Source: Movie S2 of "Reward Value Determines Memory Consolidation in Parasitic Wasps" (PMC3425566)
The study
The authors train females of two parasitic wasp species, Cotesia glomerata and Trichogramma evanescens, to associate an odour with a host, and test their memory at several times afterwards. The reward in training is the chance to lay eggs in a host, and the hosts come from two cabbage white butterflies, Pieris brassicae and P. rapae.

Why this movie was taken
It illustrates how a female Trichogramma (about 0.5 mm long; the caption gives only the genus) behaves with a host egg. The yellow, ribbed, upright object is one egg of the large cabbage white, P. brassicae. Such eggs normally sit in clutches of 20–50; this one was isolated for a better view. Single panel, ordinary colour video, no fluorescent markers and no drug treatment mentioned. The movie lasts 41 s; no clock or scale bar is visible in the two frames checked, and many of the frames are repeats. Whether it is cut or runs at real speed is not stated.

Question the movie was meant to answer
What does the female wasp do on and around the host egg, with which body parts, and where on the egg?

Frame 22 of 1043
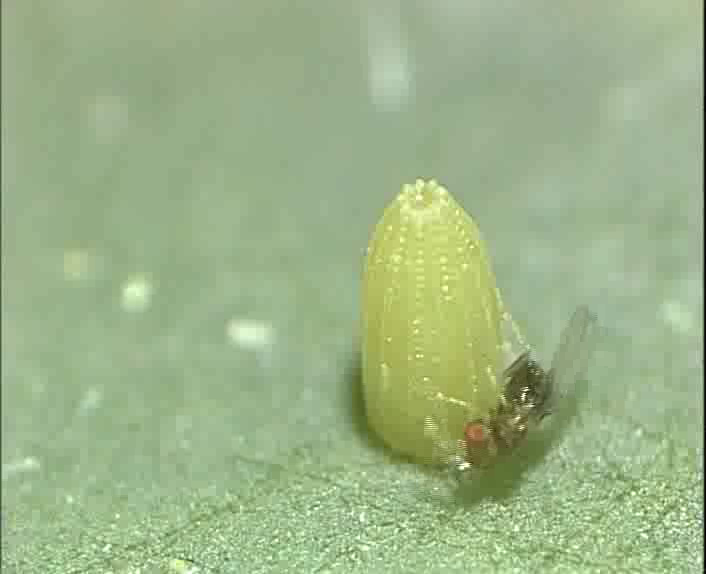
The system is a parasitoid and its host: a female Trichogramma, about half a millimetre long, and a single egg of the large cabbage white, glued upright to a leaf. The egg's yolk and embryo sit inside a ribbed chorion, with the micropyle, the sperm entry, at the tapered tip. In Trichogramma generally, a female walks over an egg drumming it with her antennae, whose sensilla read surface chemistry and curvature. She uses this to judge its quality and size, then drills the chorion with her ovipositor and lays. Her larvae eat the contents, so the choice fixes the food supply of her brood. In the study, this laying opportunity is the reward paired with an odour; the film should show which body parts contact the egg, and where.

At present she is on the egg's lower flank, head down toward the leaf and abdomen uphill, her red compound eye close to the chorion. The appendages at her head are smeared into fine stripes against the egg's base, so they are moving fast, probably antennae drumming. A thin pale limb, probably a leg, reaches across the ribs. Her wings stand off the body, and no ovipositor can be resolved, so inspection is the likelier reading, though drilling is not excluded. The egg looks uniformly yellow and intact.

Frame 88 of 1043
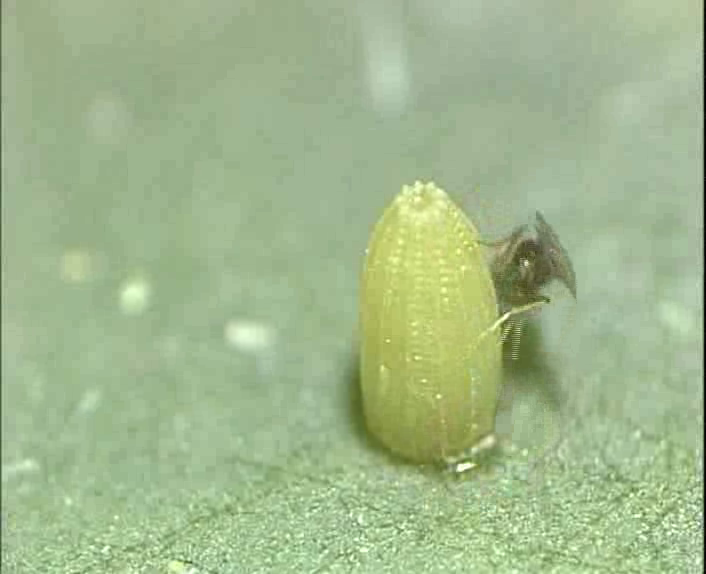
The female is surveying the egg by walking over it, not laying at one spot. She swings from head-down to head-up at the base, climbs the flank until her head is just below the crown of the micropyle, then drops back slightly and slips around the side. At the end her dark body is nearly end-on and her head is hidden, with pale legs braced across the ribs, so she is probably turning toward the far face. If playback is real-time, the climb takes only about a second.

She left the base almost at once, so drilling there, which I had left open, now looks unlikely; in Trichogramma it normally holds the female still for much longer. In related species, the duration of the walk across an egg and its curvature help set how many eggs are laid, so this circuit probably gathers size information. Faint blur ahead of her head fits antennal drumming, but the antennae are not resolved. No ovipositor insertion is visible.

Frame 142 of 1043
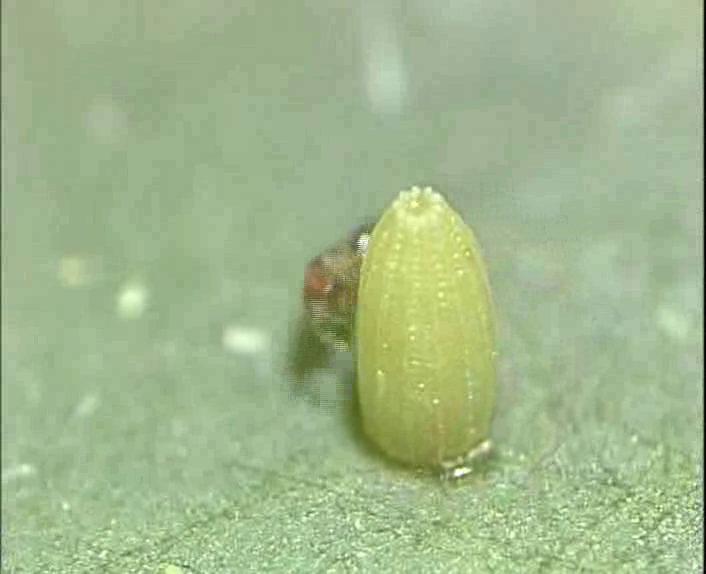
The female carries her survey around the far side of the egg, confirming the turn suspected earlier. Her dark body slips out of sight behind the upper flank, and within about half a second, if playback is real-time, her red eye appears on the opposite flank, a little lower. She has therefore gone round the egg's girth rather than over the micropyle, and so quickly that she can hardly have stopped to drill behind it. That would let her sample the chorion's curvature and chemistry on another face, though her path behind the egg is hidden.

Her advance then slows: her head comes out, draws back a little and comes out again, angled down toward the leaf. Smearing below it shows fast-moving appendages, probably drumming antennae, though forelegs are possible. The brief hesitation could be closer inspection of one patch or a change of direction. Her abdomen tip stays concealed for now, so a brief probe during this pause cannot be excluded, but her shifting head favours continued examination.

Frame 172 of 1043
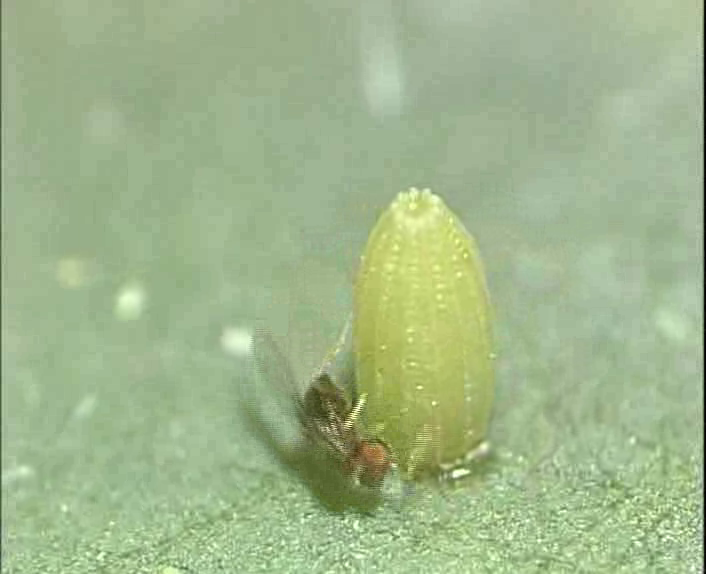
The female descends the flank head-first, surveying the egg lengthwise after going round its girth. Her head travels from the upper flank almost to the leaf, pauses briefly low down, then turns inward along the egg's base. If playback is real-time, this takes just over a second.

Her legs carry the body clear of the chorion: pale limbs reach across to the ribs, and a long one, probably a hind leg, trails uphill as an anchor. Ahead of her eye, fast-moving appendages smear over the lower chorion and then toward the egg's foot. Their place in front of the head strengthens the case for drumming antennae, though forelegs may contribute.

Her abdomen, hidden before, is now exposed and stands off the egg, and she keeps walking, so drilling is very unlikely during this descent. She is probably sampling curvature and surface cues, perhaps including where egg gives way to leaf, which could mark the host's lower limit.

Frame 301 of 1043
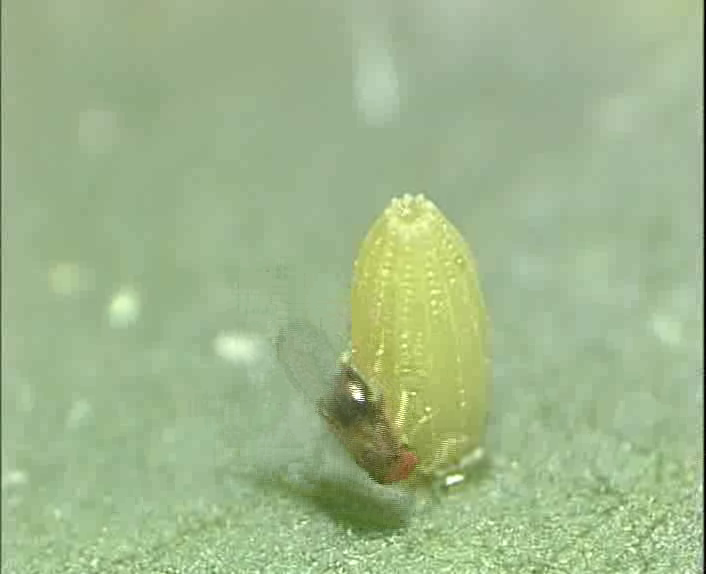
The female breaks off her inspection of the base, climbs back up the same flank and then stops, her first clear halt. She turns inward low on the chorion and is at mid-to-upper flank within about two seconds (if playback is real-time). She then drops back slightly and holds one spot near mid-flank, her head almost stationary for about two seconds, pale legs braced on the ribs below her. Both eyes face around the egg, and faint appendages blur against the chorion ahead of them, so antennal drumming probably continues.

The halt could be prolonged sensing of one patch or a trial probe; her abdomen tip is hidden behind her body and wings. Drilling and laying in Trichogramma usually take far longer, so a completed laying is unlikely. She then reverses head-down to the base in under a second, appendages again smeared over the lower chorion. Revisiting it suggests she is still examining the egg, or choosing a drilling site.

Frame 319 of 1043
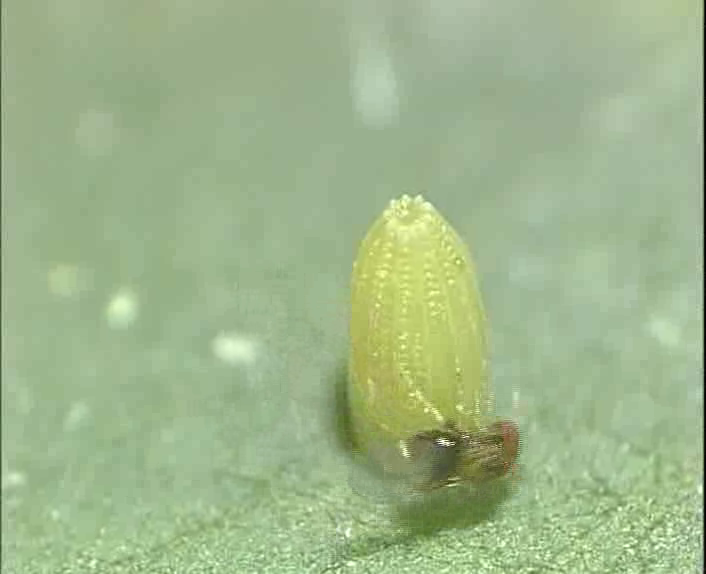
The female does not stop to drill at the base: she turns out of her descent and walks around the egg's foot, crossing the near face. Over about 0.7 s (if real-time), her body swings from steeply head-down to nearly level with the leaf, and her head passes the opposite edge of the egg, tilting slightly upward at the end. Pale legs reach uphill and grip the ribs, while her shadow on the leaf suggests that the egg carries her weight.

This path samples the egg's girth at its lower limit, complementing her earlier higher circuit and lengthwise walks. It could add to an estimate of size, though she may simply be searching for a site. Her dark hind body stays exposed and moving, with no visible ovipositor insertion.

Her stepping legs also smear into fine stripes, so the earlier smears alone are weaker evidence for drumming than I suggested. The faint blur ahead of her head remains consistent with antennae, probably with forelegs contributing.

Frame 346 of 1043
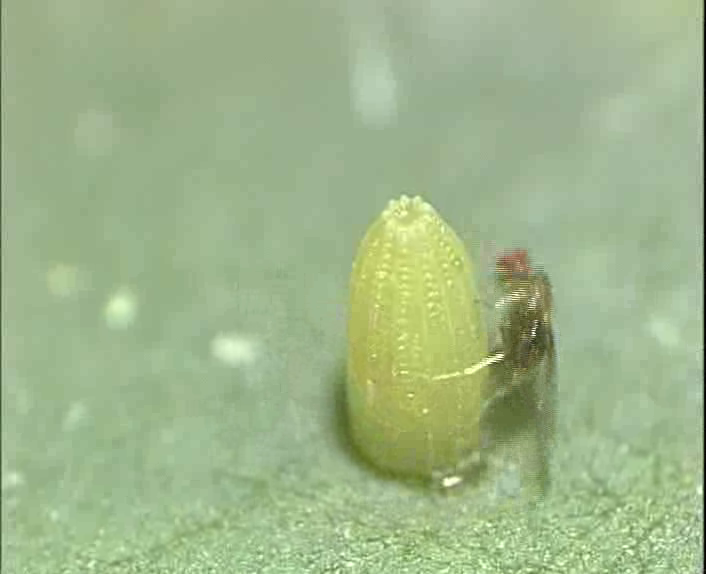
The female turns from her walk around the egg's foot into a climb up the flank she climbed at the start. Her path behind the egg and across its near face now roughly closes a loop around it. From nearly level she swings head-up, then rises steadily until her head is beside the upper flank, in about a second if playback is real-time. This again combines girth and length, as a size survey would, though repeated searching for a drilling site would look similar.

Her long legs do the climbing: one pale leg keeps its tip in nearly the same place on the ribs while her body moves up past it. The ridged chorion probably gives her tarsi purchase. Her body stays a good leg's reach off the egg, with wings trailing toward the leaf and a clear gap below her abdomen, so she is not drilling here. Short pale appendages bridge head and chorion early in the climb, but I cannot separate antennae from forelegs, and drumming remains an inference.

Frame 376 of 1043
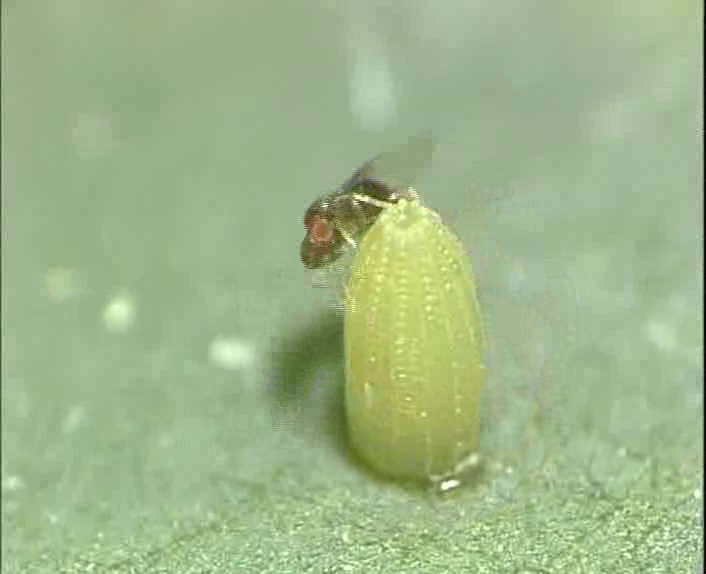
The female carries her climb over the egg's summit, the first crossing of the micropylar end seen so far. Her head reaches the crown, slows a little as it passes just behind the micropylar knobs, then tips head-down over the opposite flank, all in just over a second if playback is real-time. This adds the sharply curved pole to the girth and flanks she has already walked, so a survey would now include the egg's full height. Simple patrolling for a drilling site would look much the same.

Her long pale legs bridge the curve: one trails down the flank she is leaving while her forebody goes over, and at the end a leg still reaches back to the crown. As she starts down, fine appendages smear against the chorion just below her face, probably drumming antennae, perhaps with forelegs. Her hind body crosses the tip without stopping, so she probably did not drill at the micropyle.

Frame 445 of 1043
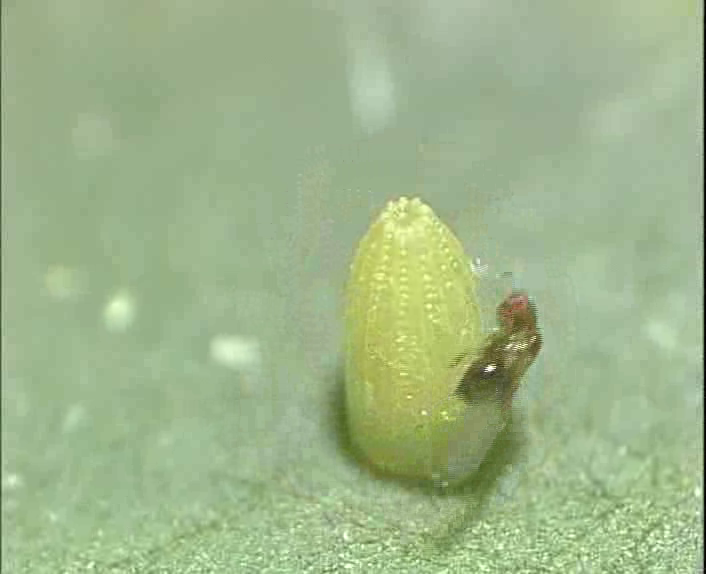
The female repeats her circuit of the egg, so one pass over this host was not enough to end her inspection. She runs head-down from the crown, turns inward low on the flank, crosses the near face just above the leaf and swings head-up to climb the far flank, in about 2.7 s if real-time. This is nearly the route she walked before going over the summit. In Trichogramma, size estimates are tied largely to the first walk across an egg, so retracing it shifts my reading somewhat toward rechecking the surface or searching for a drilling site.

While she crosses the foot, her body hangs below several pale legs braced uphill on the ribs, confirming that the chorion carries her weight. Fine smears ahead of her face low on the egg, and again as she climbs, fit antennae tapping, though forelegs may contribute. Her hind body stays exposed and moving, with no visible drilling posture, so laying here is very unlikely.

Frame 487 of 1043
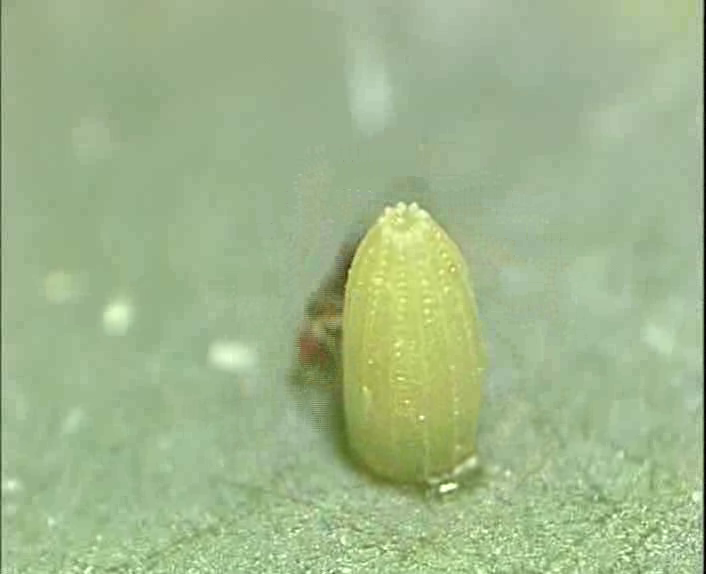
The female begins another lap of the egg in the same direction as before, climbing the same flank and coming down the opposite one, so she is still examining the host. This time she cuts across the far face below the micropyle instead of passing over the crown. Her head vanishes behind the shoulder and an eye shows on the other flank roughly half a second later (if real-time), while her wings still show behind the crown. The eye almost slips back behind the egg, then comes out again and descends head-down to about mid-flank, much as she hesitated when she first rounded this shoulder. The same circulation on slightly different lines adds new strips of chorion, which fits rechecking or looking for a drilling site better than a single size measurement.

A pale leg reaches far across the ribs during the climb, and another trails down the flank as she rounds the shoulder, anchoring her. Smearing beyond her face at the end fits drumming antennae, though forelegs may contribute. Her abdomen is hidden on the far face, but she keeps moving, so drilling there is very unlikely.

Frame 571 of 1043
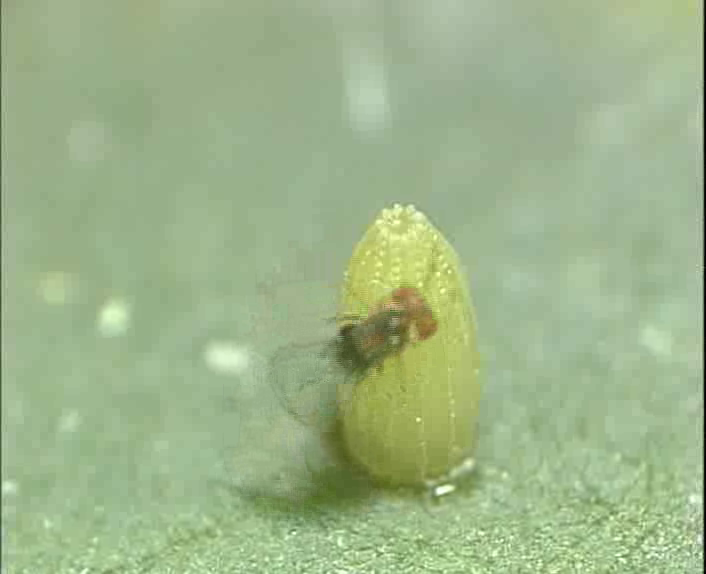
The female leaves her established circuit: instead of crossing at the egg's foot, she turns up onto the near face at mid-height, a part of the chorion she has so far mostly skirted. She creeps down the flank for about a second (if real-time), drops quickly to near the base, then pivots from head-down to head-up and climbs obliquely until her head is above mid-height. Leaving the lap suggests she is filling in unvisited surface or searching for a drilling site, more than repeating a size measurement, though the walk alone cannot show her motive.

Just before the pivot, pale appendages smear over the lower chorion in front of her face while long legs brace uphill, so probable antennal drumming seems to precede the change of course; forelegs may still contribute. Her back now faces us, with both eyes turned along the direction of travel and wings trailing off the flank. Her abdomen tip is not resolved, but she has just arrived and shows no sustained drilling posture.

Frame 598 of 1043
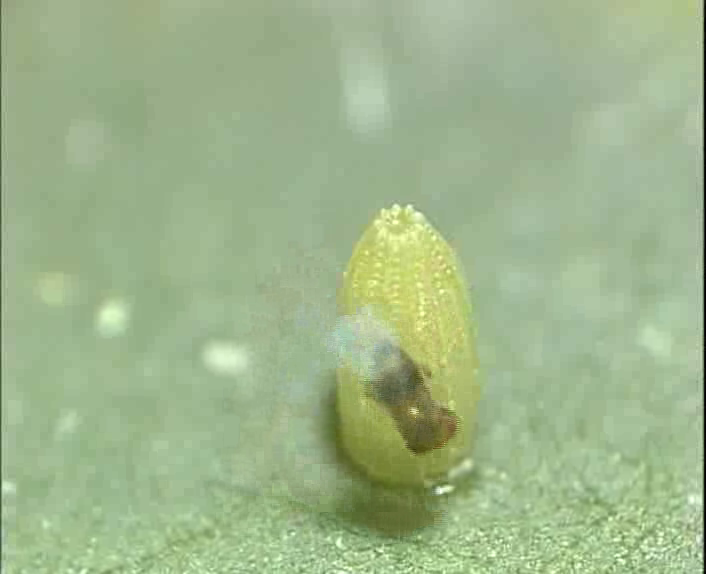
The female abandons her oblique climb within a fraction of a second and turns back toward the egg's foot, so she is still searching the near face rather than settling to lay. Her head edges a little farther up and across, then swings down through level to steeply head-down, and she advances toward the lower flank, all in about a second if playback is real-time.

For much of the turn her hind body stays near the same part of the mid-flank while her head sweeps an arc over the chorion. She is probably pivoting on her hind legs, which would let her antennae sample a fan of surface without walking a full lap. Just before she turns, a thin dark appendage projects ahead of her eyes onto the upper chorion. It is probably an antenna touching the egg, the best sign of one so far, though a foreleg is possible.

This pivot could resemble a female anchored by her ovipositor, but her abdomen shifts slightly during the turn and then follows her downhill, so sustained drilling is very unlikely. What triggered the reversal is not visible.

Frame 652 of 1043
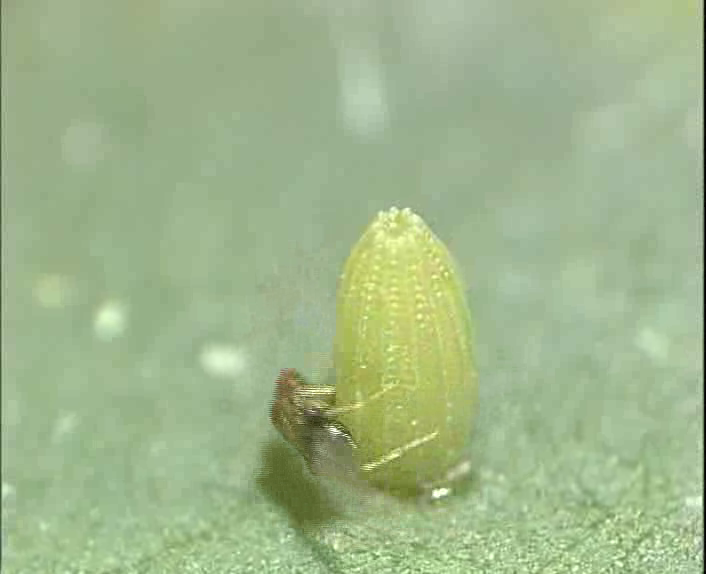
The female goes back to the egg's foot and reverses the direction in which she circles the host. She runs head-down to the foot and stays there for a few tenths of a second. She then swings her head to the other side, crosses the near face just above the leaf and turns head-up, all in about 2.1 s if real-time. The low route is familiar, but her earlier crossings ran the opposite way, and she is now starting up the flank she has so far come down. Retracing the same strip in reverse fits rechecking or site searching better than a first size measurement. What made her turn round is not visible.

Her legs suspend her during the crossing: long pale limbs reach uphill to the ribs while her dark abdomen hangs beneath, and one hind leg still spans the chorion as she starts up. Fine parallel appendages now bridge her forebody and the flank, probably forelegs, perhaps with antennae among them, so drumming remains inferred.

Her abdomen travels visibly with her, making drilling during the crossing very unlikely. At the end her hind body lies close to the egg with its tip unresolved, so a probe there is not excluded.

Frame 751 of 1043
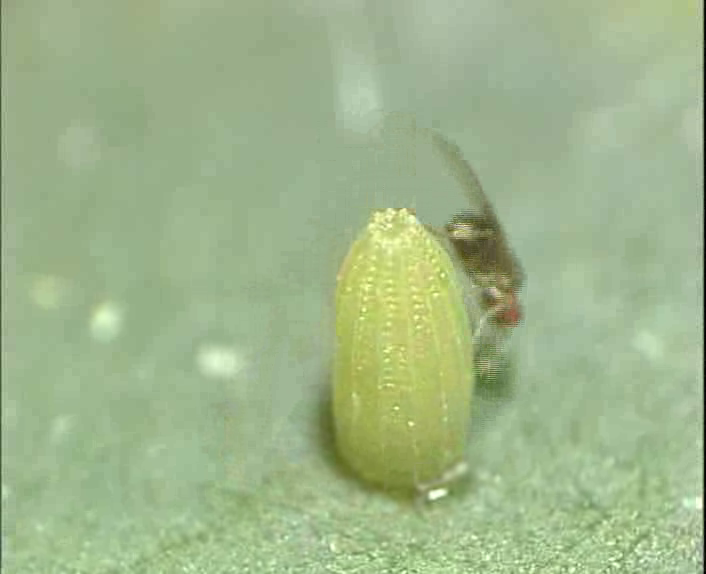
The female leaves the egg's foot and crosses the micropylar end again, this time approaching from the far face, so she is still examining the host. Her hind body followed her up, which makes drilling at the base very unlikely. She hesitates low on the flank with a pale hind leg braced on the ribs, then climbs faster and slips behind the upper flank. She reappears behind the micropylar knobs with both eyes facing us and stays over the crown for about 1.3 s. There she stands high with her front legs among the knobs, before turning and descending the opposite flank head-first. The whole passage takes about 3.9 s if real-time, and it keeps her new direction of circling: up the flank she used to come down, and down the one she used to climb.

The stay at the summit gives her a longer contact with the sharply curved pole than her first crossing did. Such repeated coverage fits rechecking or site searching better than a first size measurement. On the descent a thin pale appendage links her face region to the chorion, perhaps an antenna, though a foreleg is possible. She shows no sustained drilling posture, but her abdomen tip is unresolved and partly hidden during the climb.

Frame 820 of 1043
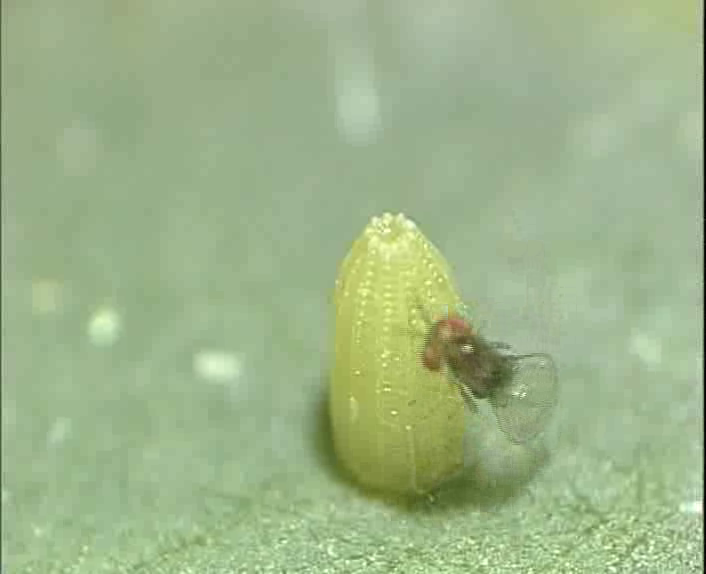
The female breaks off at the egg's foot and turns up onto the near face a second time, so she is again sampling surface that her laps mostly bypass. She walks head-down along the flank almost to the egg's foot, slows there for about half a second (if real-time), then pivots through level and climbs obliquely until her head is above mid-height. This mirrors her earlier excursion, which entered the near face from the opposite flank, and agrees with her reversed circling. Entering the same face from the other side fits continued site searching or rechecking, though the walk cannot separate them.

During the pause, her pale hind legs stretch uphill to the ribs and hold her abdomen well clear of the chorion, while appendages smear over the lower egg ahead of her face. She was therefore probably touching and sensing there, not drilling. At the end a short, thin appendage projects ahead of her eyes onto the near face, probably an antenna, one of the clearer views so far. Her abdomen tip is concealed, but she has only just arrived, and no ovipositor insertion is visible.

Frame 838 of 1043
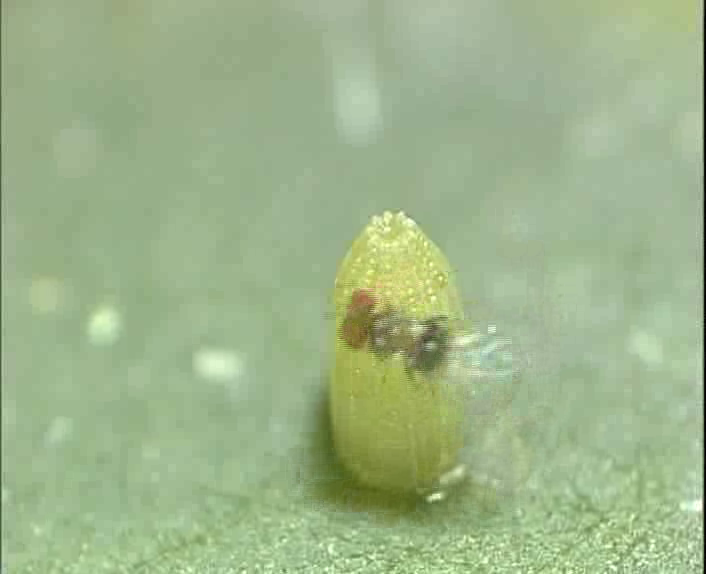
The female carries her oblique climb across the near face instead of turning back as she did on her first excursion there, so she is now walking a girthwise strip at upper mid-height that her low crossings missed. In about 0.7 s (if real-time) her head rises a little farther, then she levels out and reaches the opposite edge of the egg, tilting slightly downward at the end. New coverage at a new height fits site searching or filling in unsampled chorion, though rechecking remains possible.

A thin appendage projects ahead of her eyes onto the ribs during the climb, supporting the earlier antenna reading. As she levels, only faint smears remain at her face, so continued drumming is an inference. With her back toward us, short legs splay to either side against the chorion. Her dark abdomen follows her head onto the near face rather than staying as a fixed pivot, so she is very unlikely to be drilling here.

